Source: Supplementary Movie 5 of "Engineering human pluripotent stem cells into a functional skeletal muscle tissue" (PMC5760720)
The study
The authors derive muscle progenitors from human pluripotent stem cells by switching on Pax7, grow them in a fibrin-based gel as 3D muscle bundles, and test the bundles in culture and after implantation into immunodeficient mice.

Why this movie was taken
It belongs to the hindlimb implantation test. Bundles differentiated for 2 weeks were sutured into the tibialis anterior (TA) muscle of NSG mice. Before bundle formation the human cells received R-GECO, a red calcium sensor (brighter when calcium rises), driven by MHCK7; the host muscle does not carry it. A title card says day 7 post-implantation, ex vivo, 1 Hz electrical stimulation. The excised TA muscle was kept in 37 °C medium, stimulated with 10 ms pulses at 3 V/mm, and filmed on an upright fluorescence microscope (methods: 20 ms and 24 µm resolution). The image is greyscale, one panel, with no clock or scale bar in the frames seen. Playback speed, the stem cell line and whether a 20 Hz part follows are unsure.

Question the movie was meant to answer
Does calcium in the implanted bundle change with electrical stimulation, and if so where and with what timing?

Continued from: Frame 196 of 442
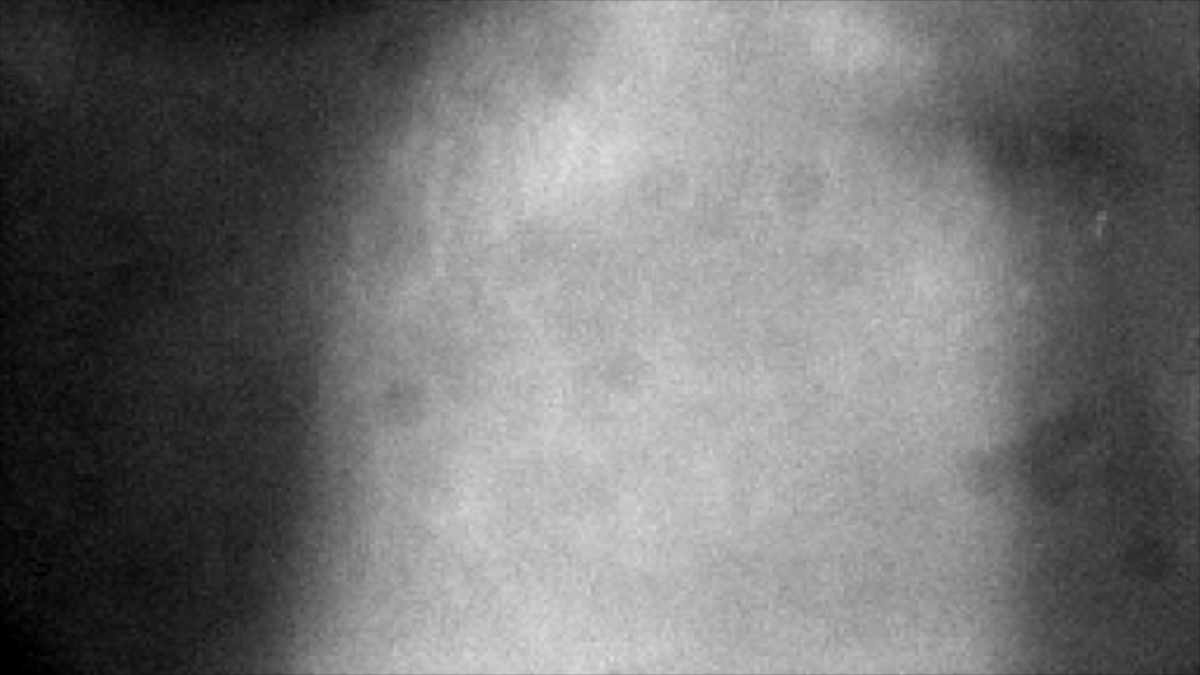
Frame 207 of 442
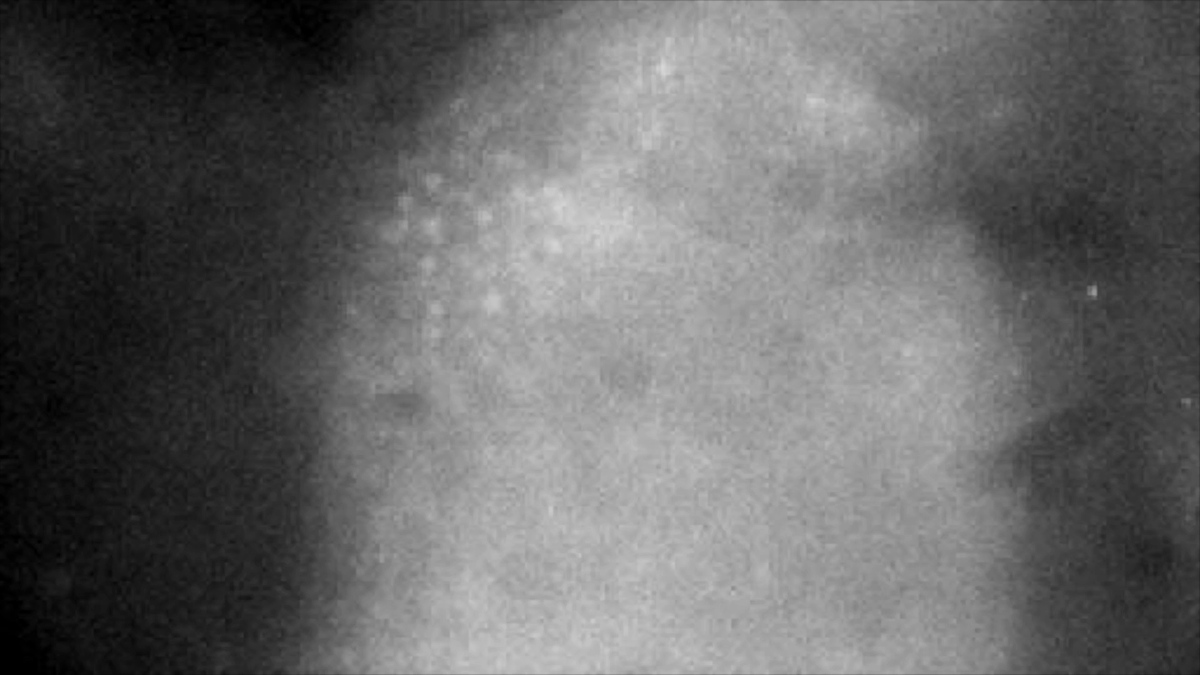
The muscle relaxes from its latest twitch while the graft clears the rest of its calcium pulse, more than half of which still showed at frame 196. The speck beside the graft is still streaked and about two fifths displaced at frame 198, which repeats 197; it is most of the way home by 200, then creeps slightly and holds from about 203. The puncta regain their outlines and earlier arrangement over the same frames, again fitting cross-bridge detachment followed by viscoelastic recoil.

Graft R-GECO dims from 196 to about 200, then stays level with no new rise. This late fade overlaps the return movement, so it is weaker evidence for SERCA reuptake than the early drop, which came while the tissue was still displaced. The outward spread at the end opposite the puncta reverses too, which fits either thinning of relaxing muscle or a wider part sliding away.

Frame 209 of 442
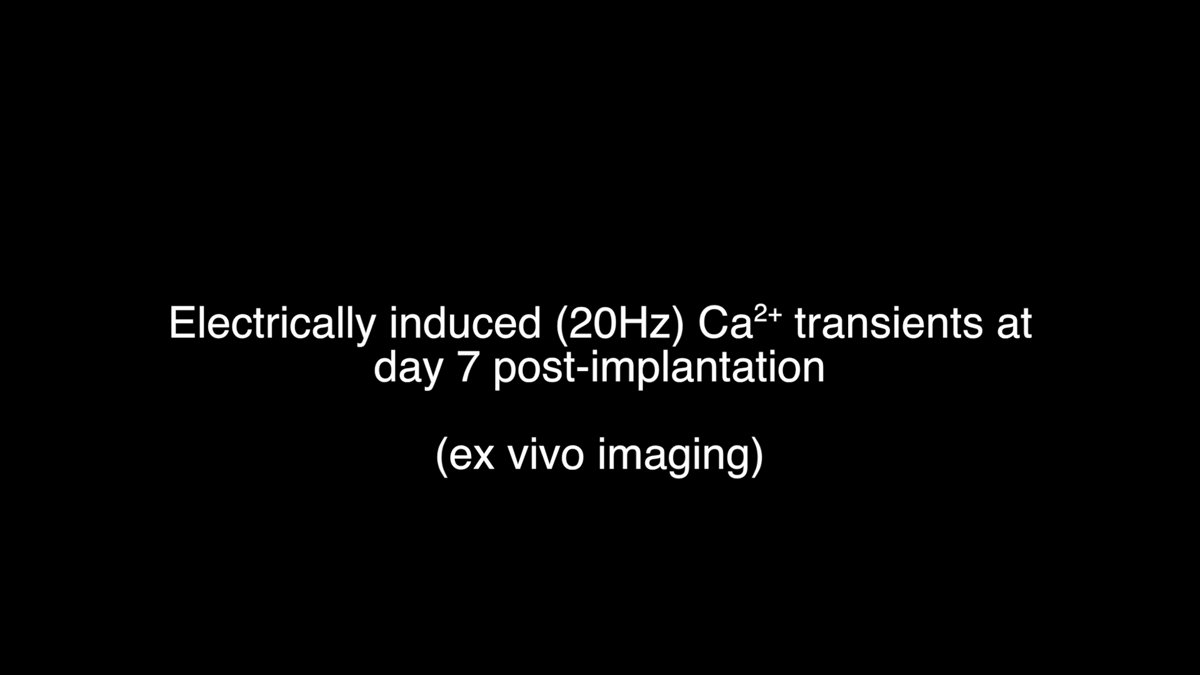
The 1 Hz test ends with the graft at rest, and the movie turns to 20 Hz, where calcium release should begin to outrun reuptake. The brighter frame 208 is probably not a calcium response: it comes about 14 frames after the last beat, roughly half a cycle early, the host-side flank brightens too, and the landmarks shift only slightly and together, without twitch-like smearing. It probably comes from an edit or a change of recording, so its brightness should not be compared with the 1 Hz resting level.

If about 27 frames span one second, R-GECO lost half of each rise in about 75 ms and most of it in 100–200 ms, whereas 20 Hz pulses arrive every 50 ms. Calcium should therefore summate into a sustained rise, and the muscle should hold a largely fused contraction. The sensor itself may set much of that pace: purified R-GECO1 takes about 120 ms to lose half its signal at room temperature (PMC3586699), probably less when warm. Calcium may thus fall faster than R-GECO dims, and the fade does not measure SERCA speed. At this frame rate single 20 Hz pulses cannot be resolved. The title card shows no response yet.

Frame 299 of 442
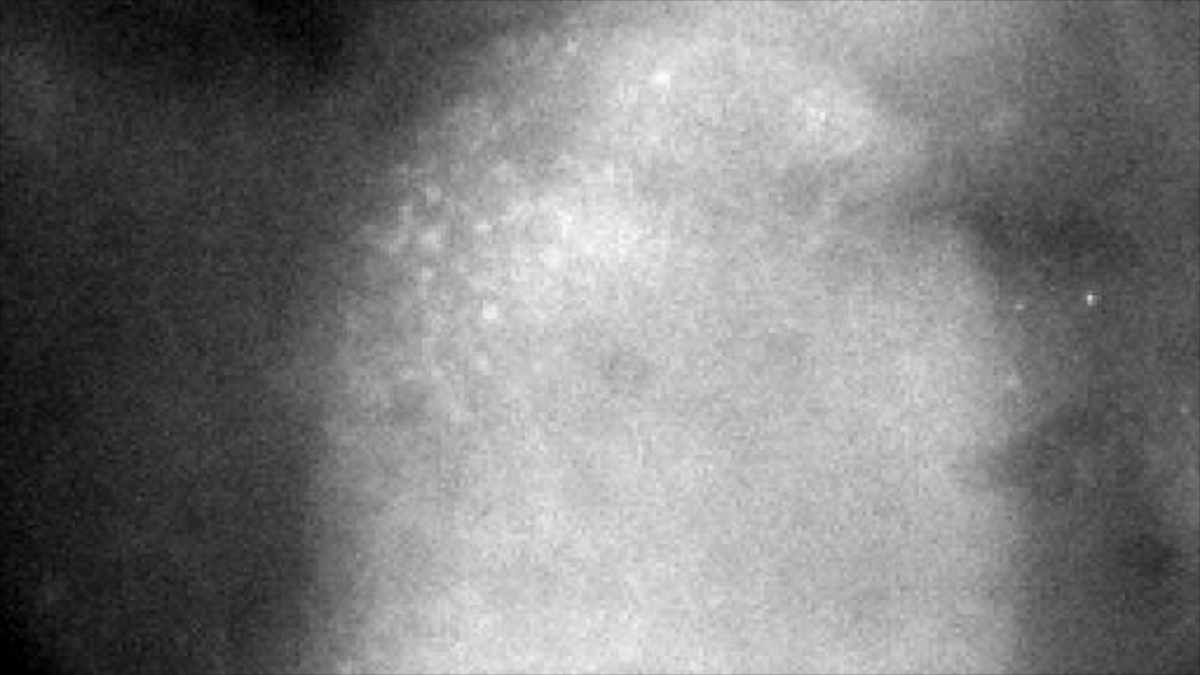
The graft is probably at rest before the 20 Hz train, though a single frame cannot prove it. This image is the same one that flashed up at frame 208 just before the title card, so that brighter frame belonged to this recording and was not a calcium response to a 1 Hz pulse. The rounded puncta and the speck beside the graft are sharp, so the tissue is not moving fast. A smoothly fused contraction, however, could also hold them still and sharp, so this could be a tetanus already under way. The familiar landmarks suggest the same muscle as in the 1 Hz test, with R-GECO still strong in the graft and the host-side flank dim. Brightness here cannot be read as raised calcium, because the flank is brighter too and display scaling may differ between recordings.

The next frames should separate the two states. From rest, the train should pull the tissue toward the puncta end and hold it there while graft R-GECO climbs to a plateau, as release outpaces SERCA. From tetanus, both should fall back when pulses stop. A plateau that sags during the train would suggest weakening release or fibres losing excitability.

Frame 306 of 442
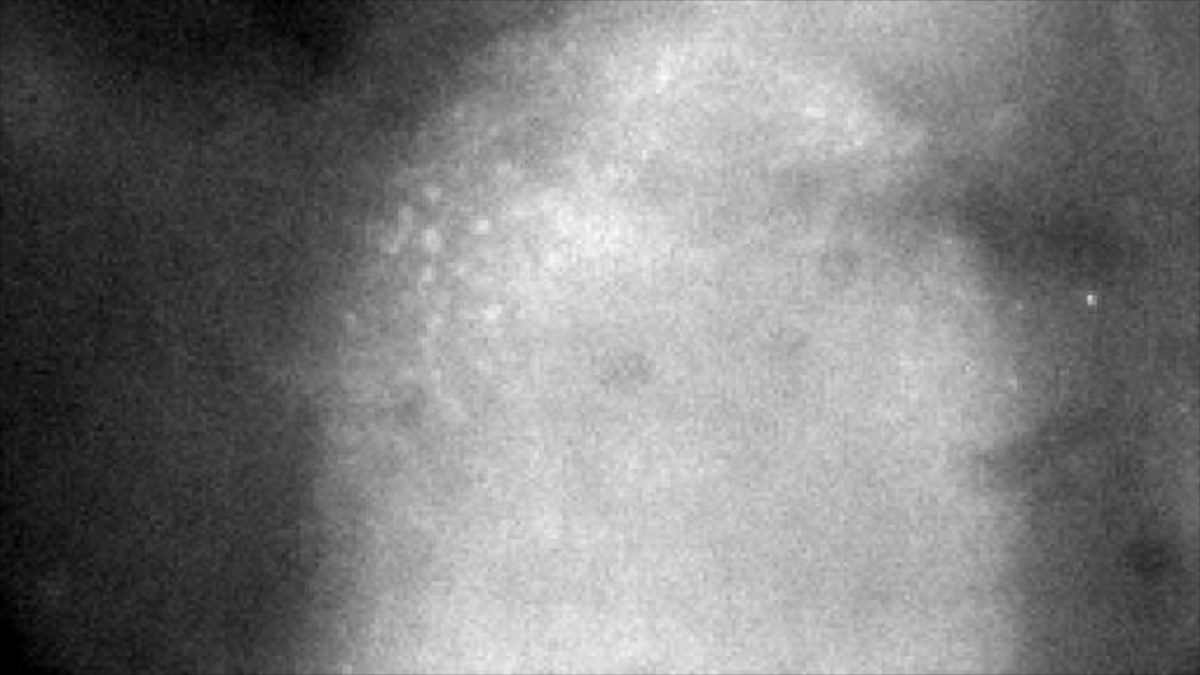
The graft and its host muscle hold steady, most likely at rest with the 20 Hz train not yet begun. The puncta and the speck beside the graft keep their places and sharp outlines, and R-GECO in the graft varies only by frame-to-frame noise, with no rise or decline. If the playback matches the 1 Hz section, these seven frames cover about a quarter of a second, long enough for about five pulses at 20 Hz. A train starting here should therefore already have pulled the tissue and raised calcium, so its onset probably lies ahead.

An established, fused tetanus is not excluded: release and SERCA reuptake could balance at a high plateau while the tissue stays contracted. The absence of ripple does not help, since pulses this close together would not be resolved. The steady interval does argue against spontaneous twitching or large spontaneous calcium release, and it gives a more reliable reference than frame 299 alone.

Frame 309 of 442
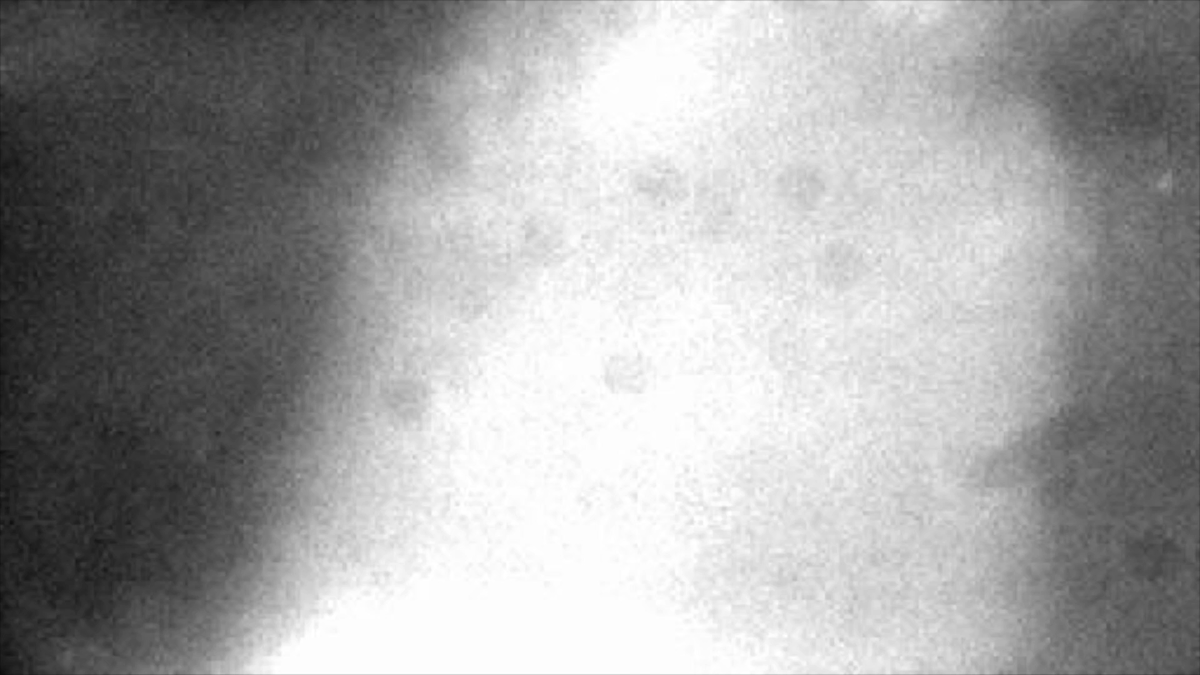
The 20 Hz train very probably starts here, driving the muscle into contraction while calcium rises in the graft. The puncta smear at frame 307, and by 308 the tissue has been pulled strongly toward the puncta end and graft R-GECO has jumped, far more than the dark host-side flank. This settles the earlier doubt: frames 299–306 showed rest, not an established tetanus.

At frame 309 the graft has not dimmed and the speck beside it has moved slightly farther in the pull direction, whereas after 1 Hz twitches R-GECO soon began fading. That fits new release arriving before SERCA can clear the last pulse, but two frames cannot yet establish a plateau.

The graft again spreads outward at the end opposite the puncta, where thickening or incoming tissue could add brightness. Parts of the graft are now saturated, so further calcium rises there would be hidden. Host fibres may still supply much of the force.

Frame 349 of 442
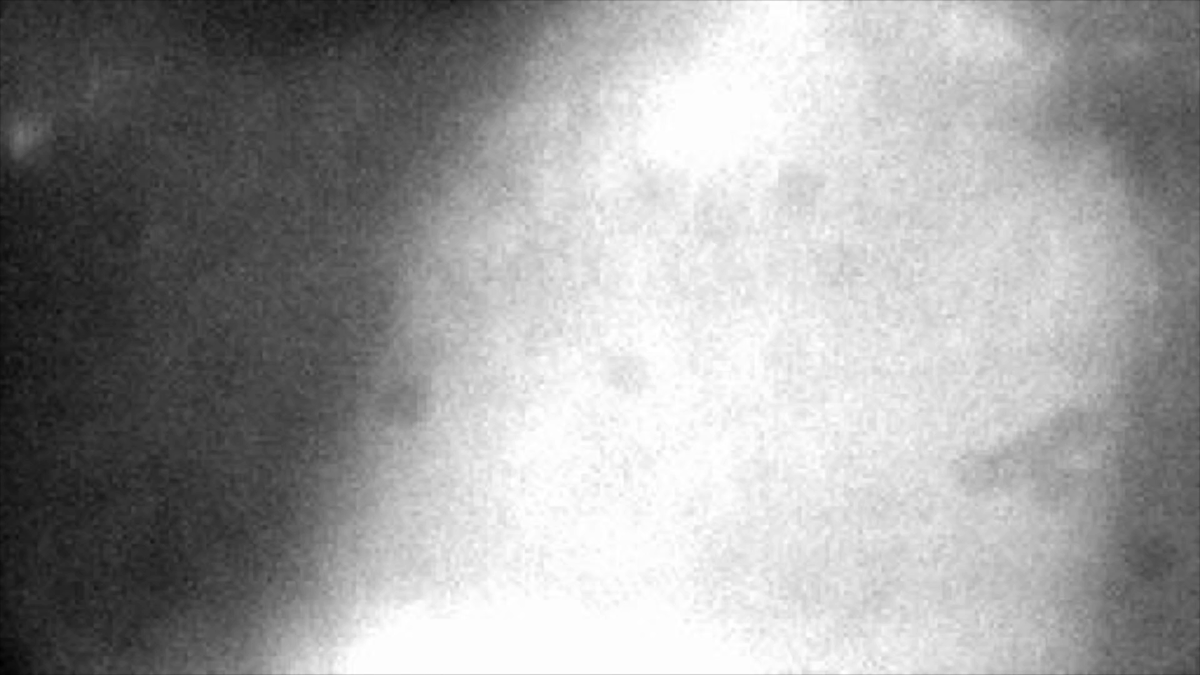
The muscle holds a largely fused contraction and the graft keeps its calcium high, so release now roughly keeps pace with SERCA reuptake. For about 40 frames, roughly 1.5 s or 30 pulses if playback is unchanged, graft R-GECO never collapses as it did within a few frames of each 1 Hz twitch. This supports summation and suggests the train runs until about frame 348; at 349 the graft and the saturated area take a first step down.

The plateau is steadier than it looks. The tissue edges slightly farther in the pull direction until about frame 316, then slides sideways, across the graft's length, and slightly back, by roughly half a twitch's excursion by 348, carrying both graft borders past the stationary dust spots. As it goes, the graft dims along the border it leaves and brightens along the border it moves into, so much of the shrinkage in the saturated area comes from displacement. No clear decline in release can be read, although saturation hides the true peak and would mask a modest one. Steady R-GECO while the tissue slides also shows that position does not set the signal. The slide could reflect host force yielding, uneven host contraction or viscoelastic stretch.

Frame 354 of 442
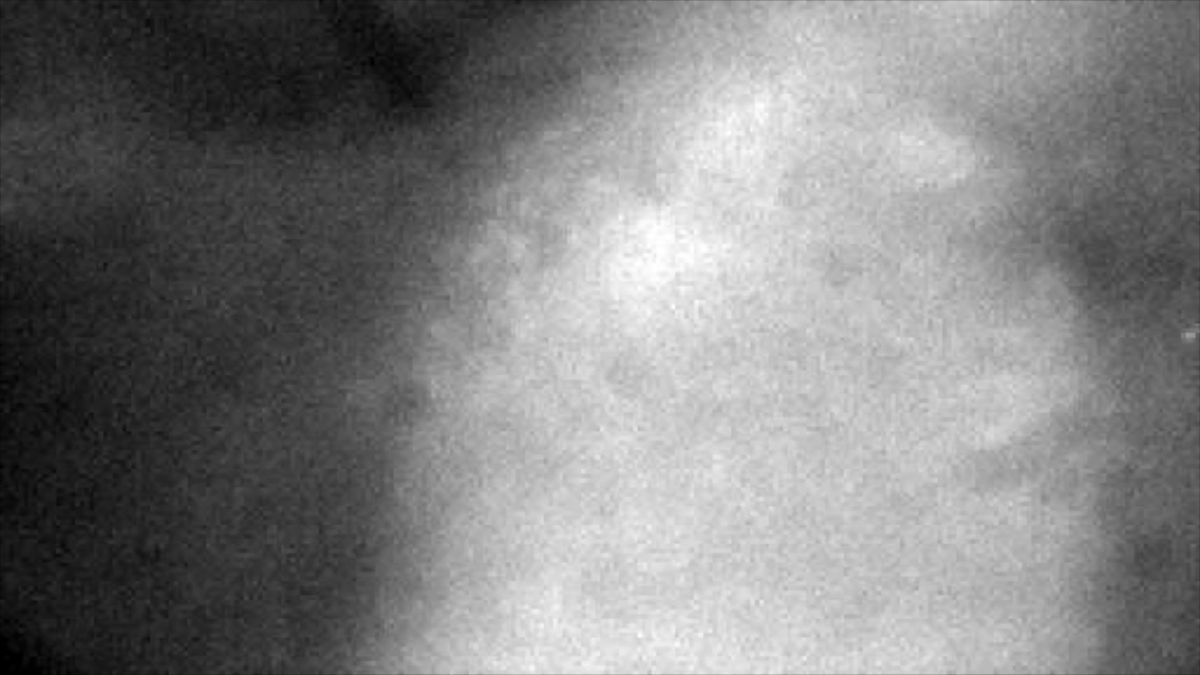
The 20 Hz train has probably just ended: without fresh release, calcium drains from the graft fibres and the muscle starts to relax. Graft R-GECO falls steeply from frame 349 to 352, and the saturated areas disappear, while the host-side flank dims about a third as much. This collapse is far steeper than anything during the plateau, so stopped pulses explain it better than gradual fatigue or bleaching, although no pulse marker confirms it.

This time calcium does not clearly lead mechanics. By 351 about 70% of the dimming is done, and the bright patches near the puncta end have recovered about three quarters of their pull; by 352 both are nearly complete. The tissue then slides past its resting position, to about a quarter of a twitch's excursion beyond it by 354, and is still well off to one side. With the graft near its resting brightness in that displaced position, movement alone cannot set the signal. The R-GECO fade takes a few frames, as after a twitch, and may be limited by the sensor letting go of calcium as well as by SERCA. Host fibres that relax quickly could account for the prompt recoil.

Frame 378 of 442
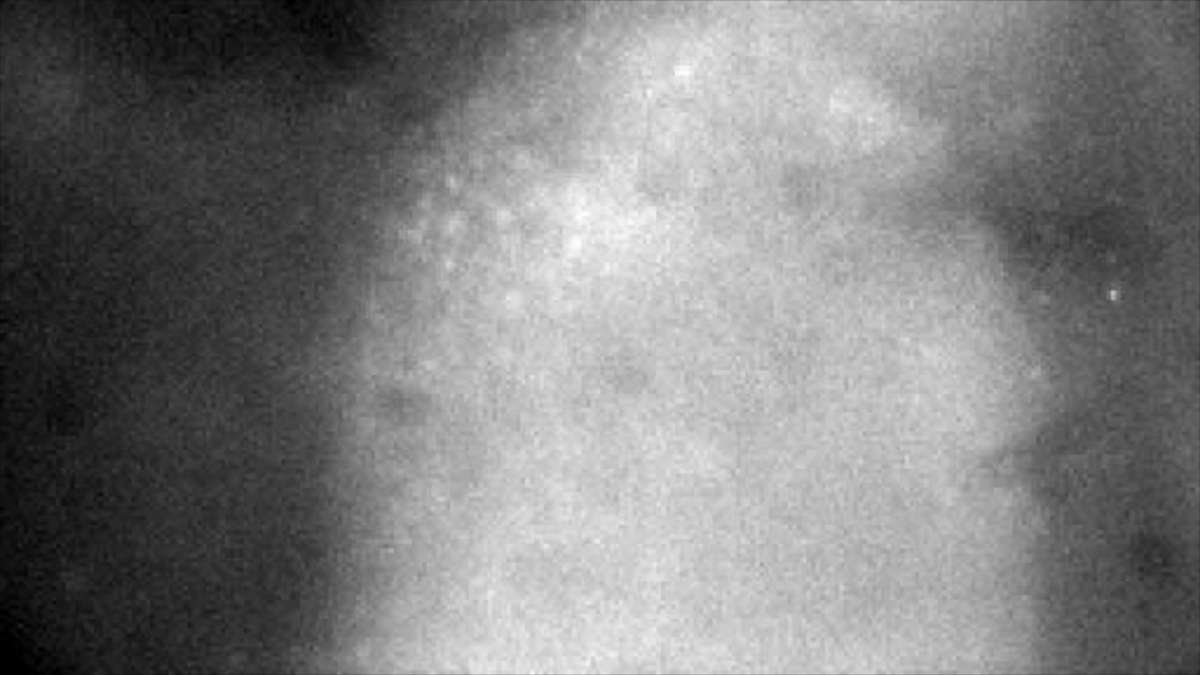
The muscle keeps relaxing from the tetanus and the graft falls quiet, which supports the train having ended: nearly a second passes, if playback is unchanged, with no new contraction or R-GECO rise. From its overshot position the speck beside the graft moves quickly back toward rest until about frame 360, then creeps ever more slowly. It is still creeping at 378, and remains to one side of its place before the train by about a fifth of a twitch's excursion. The puncta near the graft's end reappear as the tissue slows.

This slow tail outlasts those after 1 Hz twitches, which ended within a pixel or two of the start. It probably reflects viscoelastic recoil after a larger, longer contraction. Lingering calcium in host fibres could also contribute, since mouse fast muscle relaxes more slowly after longer tetani, as its calcium buffer parvalbumin saturates (PMC9138604), but host fibres carry no sensor.

Graft R-GECO stays level within about 1–2% after 354, so clearance was essentially over before the sideways recovery. I see no after-discharge or secondary calcium rise, suggesting that SERCA restores a stable resting state after tetanic load, although weak local release could be missed.

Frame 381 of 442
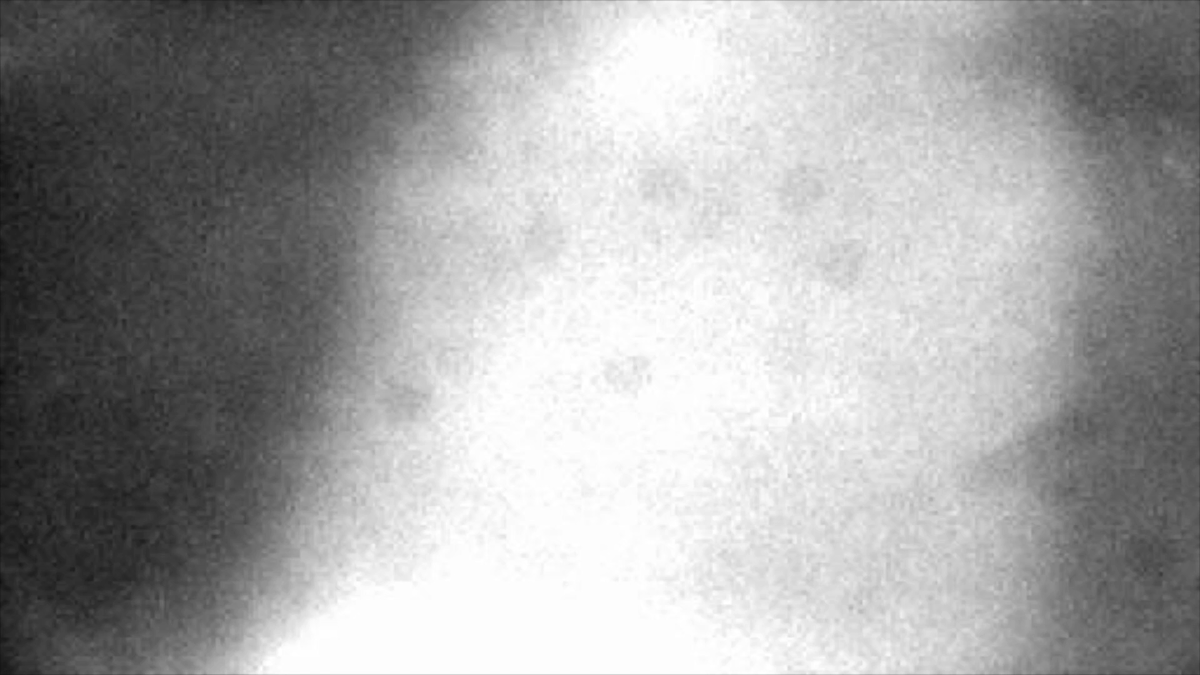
A second stimulus train very probably begins here, and the graft answers with fresh calcium release after roughly a second of rest, if playback is unchanged. At frame 379 the tissue has been pulled toward the puncta end, the puncta smear away and graft R-GECO jumps; it climbs further through 380 and 381, spreading saturation. After a 1 Hz twitch the signal was already fading by then, so this rise fits pulses summating faster than SERCA can clear them.

Most of the pull is complete by 379–380, when the faint speck beside the graft has little farther to go, so displacement alone poorly explains the continuing rise. Thickening or incoming tissue may still add brightness at the opposite end. The host-side flank gains about a third as much as the graft, perhaps from scattered graft light.

The graft therefore stays excitable after the first tetanus, with enough releasable calcium for a strong second response. Saturation prevents comparing peaks, and host fibres may still supply the force.

